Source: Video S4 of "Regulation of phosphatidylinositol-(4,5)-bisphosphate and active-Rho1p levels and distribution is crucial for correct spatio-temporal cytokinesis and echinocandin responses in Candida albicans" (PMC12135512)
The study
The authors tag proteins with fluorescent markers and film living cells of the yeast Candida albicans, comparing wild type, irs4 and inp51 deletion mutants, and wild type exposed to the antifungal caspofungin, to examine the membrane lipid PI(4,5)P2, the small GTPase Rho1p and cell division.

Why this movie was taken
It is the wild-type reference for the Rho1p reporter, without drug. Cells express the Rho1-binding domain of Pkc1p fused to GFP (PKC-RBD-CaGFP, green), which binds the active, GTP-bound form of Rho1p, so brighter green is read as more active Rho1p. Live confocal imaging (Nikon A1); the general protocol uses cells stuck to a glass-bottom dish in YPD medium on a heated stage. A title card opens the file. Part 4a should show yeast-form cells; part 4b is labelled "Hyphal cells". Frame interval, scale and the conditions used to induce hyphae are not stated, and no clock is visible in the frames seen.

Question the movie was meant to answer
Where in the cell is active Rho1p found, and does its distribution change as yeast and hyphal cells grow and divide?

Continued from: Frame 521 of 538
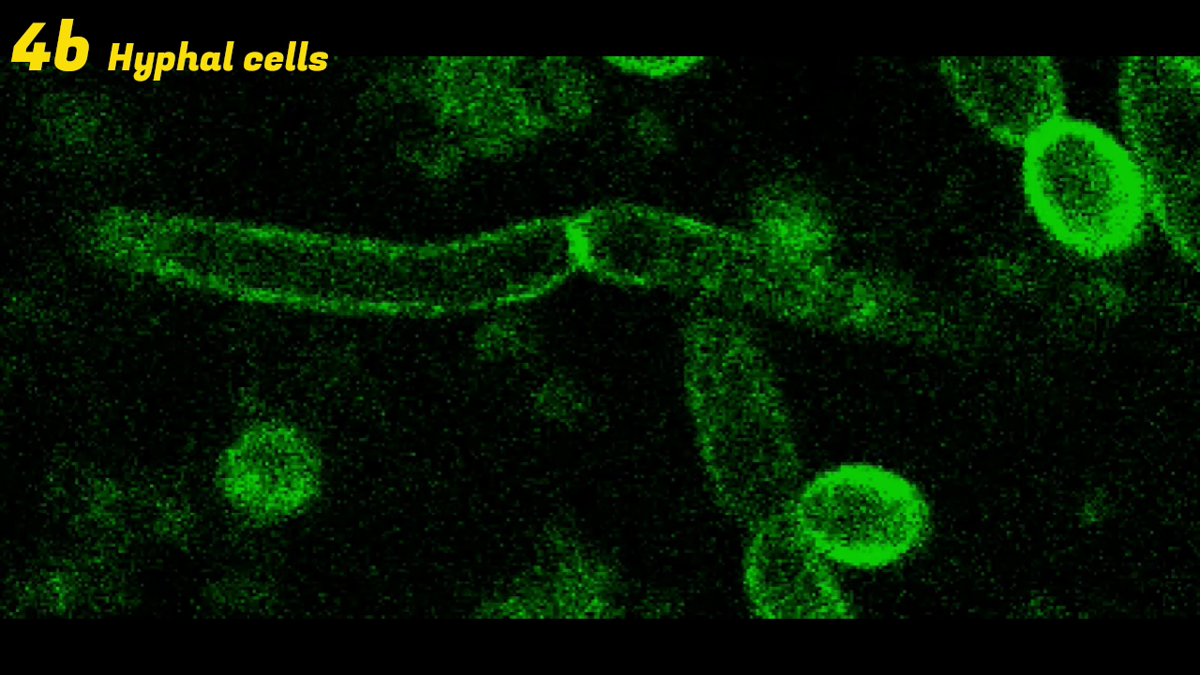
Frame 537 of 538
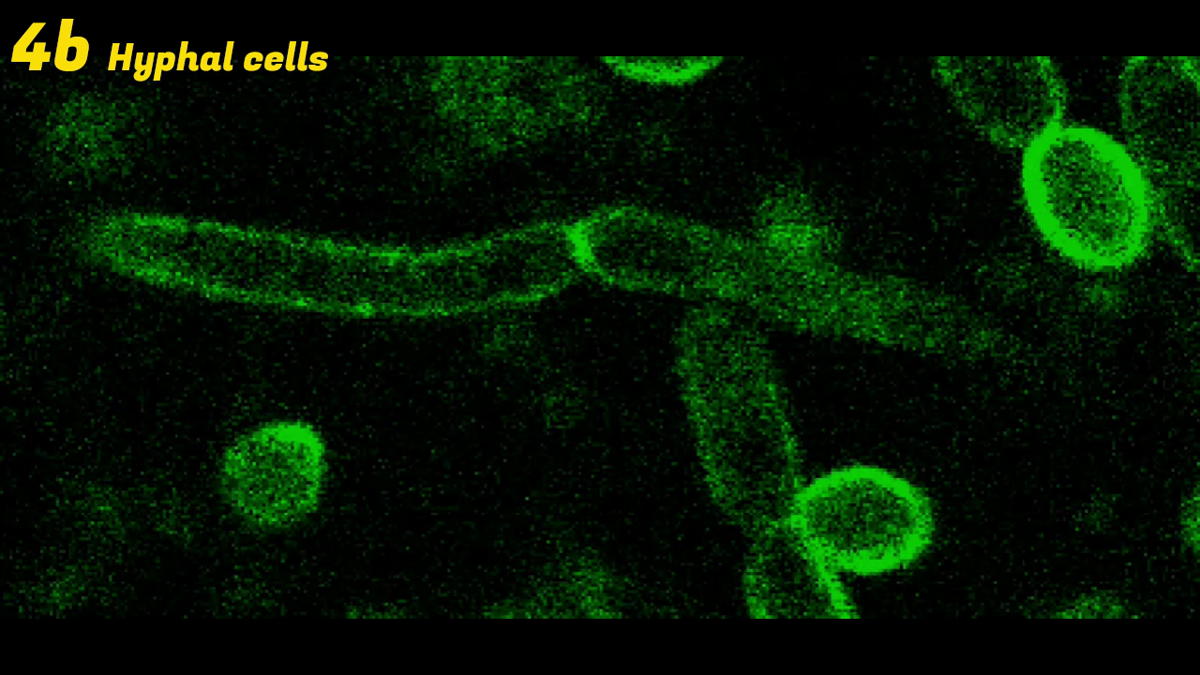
The solitary cell, unbudded throughout this part, has finally polarised: active Rho1p gathers as a bright cap at one pole, and the cell outline there begins to bulge. The cap is seen only in the last recorded image. This repeats the enrichment before outgrowth seen in other cells, probably as polarity cues recruit Rho1 exchange factors to a new bud site. A focus shift occurred in the same interval, but focus alone would not easily create a one-sided cap.

Both young buds now have strong, fairly even rims, supporting broader growth. The lower bud's base is brighter, perhaps from crowded membranes as much as from neck recruitment.

The filament's bar remains as an oblique line but is now thinner and shorter, covering about a quarter of its greatest area, while the compartment's flanks have kept their brightness. That continued shrinkage supports a decline in Rho1p activity after septum formation, although tilt of the junction could contribute. Its far tip is sharper but has not clearly advanced, and the compartments remain joined.

Across the movie, active Rho1p cycles between emerging sites, growing membrane and division sites in both forms, although sustained true-hyphal growth was not clearly shown.

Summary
*Candida* builds membrane and wall at selected cortical sites, and Rho1p-GTP probably helps couple these sites to glucan synthesis, actin organisation and cytokinesis. Times are frame numbers, because no interval is given; each recorded image is held for six frames.

In the yeast part, active Rho1p lined growing buds, often as a distal crescent, while mothers stayed weaker (167). It spread around the enlarging buds, gathered at necks (216–252), then faded from most as pairs bent (by 281), in two pairs leaving an arc on the mother's side.

In part 4b, a different set of cells, probe enrichment preceded most outgrowth (299–311), filled the small buds, then resolved into cortical rims (323–347). The filament's new compartment elongated (312–431), with probe even around it at first and then enriched along a distal zone (365–420). Bands formed at the lower neck (401–431), at the base of the long edge bud (401–456) and at the filament's constriction (by 449). The lower band thinned by 461; the filament's was strongest near 474 and shrank to about a quarter of that area by the end, without visible separation. A second round of buds grew from 431 onward, and the long-unbudded solitary cell polarised in the last image.

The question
This movie answers the question partly: clearly for budding and division, weakly for true hyphae. Active Rho1p is enriched at emerging sites, growing bud cortex and division junctions, and it moves between them. Frames 167, 239 and 281 show bud, neck and fading neck in yeast; 299, 365, 449 and 537 show emergence, growth and septal bands in part 4b. The filament's constricted, banded junction looks pseudohyphal, so sustained true-hyphal growth is not established. Focus drift, clipped bright signal in part 4b, probe expression and unbound probe limit brightness comparisons, and there is no membrane control or RBD mutant. In the companion mutant movie (S5) the probe also forms compact patches, some inside the cell edge, overlapping PI(4,5)P2; no such patches are seen in these cells away from growth and division sites. This movie alone does not test irs4, inp51 or caspofungin.

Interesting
1. Filament elongation slowed before a band occupied its constriction: the tip advanced steadily to about 408, slowed over 408–443, and had nearly stopped by 449. The band therefore cannot be the only cause; a cell-cycle switch may withdraw Rho1p activators or vesicles from the tip and send them to the septum. Confidence is low to moderate: one filament, with its tip leaving focus over the same period. Test with z-stacks of a membrane marker, Rho1p probe and exocyst marker in many filaments, with septin or ring assembly blocked.

2. A bud emerged beside the lower neck while its band was still bright (about 437–456). In budding yeast, Gps1 sustains Rho1 at the division site and restrains premature Cdc42 activation there (PMC3582507), so the overlap asks how polarity is separated at such short range here; the septum may already be complete. The overlap is fairly certain; the parent cell and cause are not. Test by imaging septins, active Cdc42 and a chitin stain together.

3. The solitary cell kept a cortical rim without budding (about 323–474), its outline then blurred, and a polar cap appeared only in the last image. General cortical Rho1p activity may be insufficient for budding, with local concentration or upstream Cdc42 cues deciding. Confidence is moderate for the unbudded rim, low for the mechanism. Test with optogenetic local Rho1p or Cdc42 activation in cells with a cell-cycle marker.

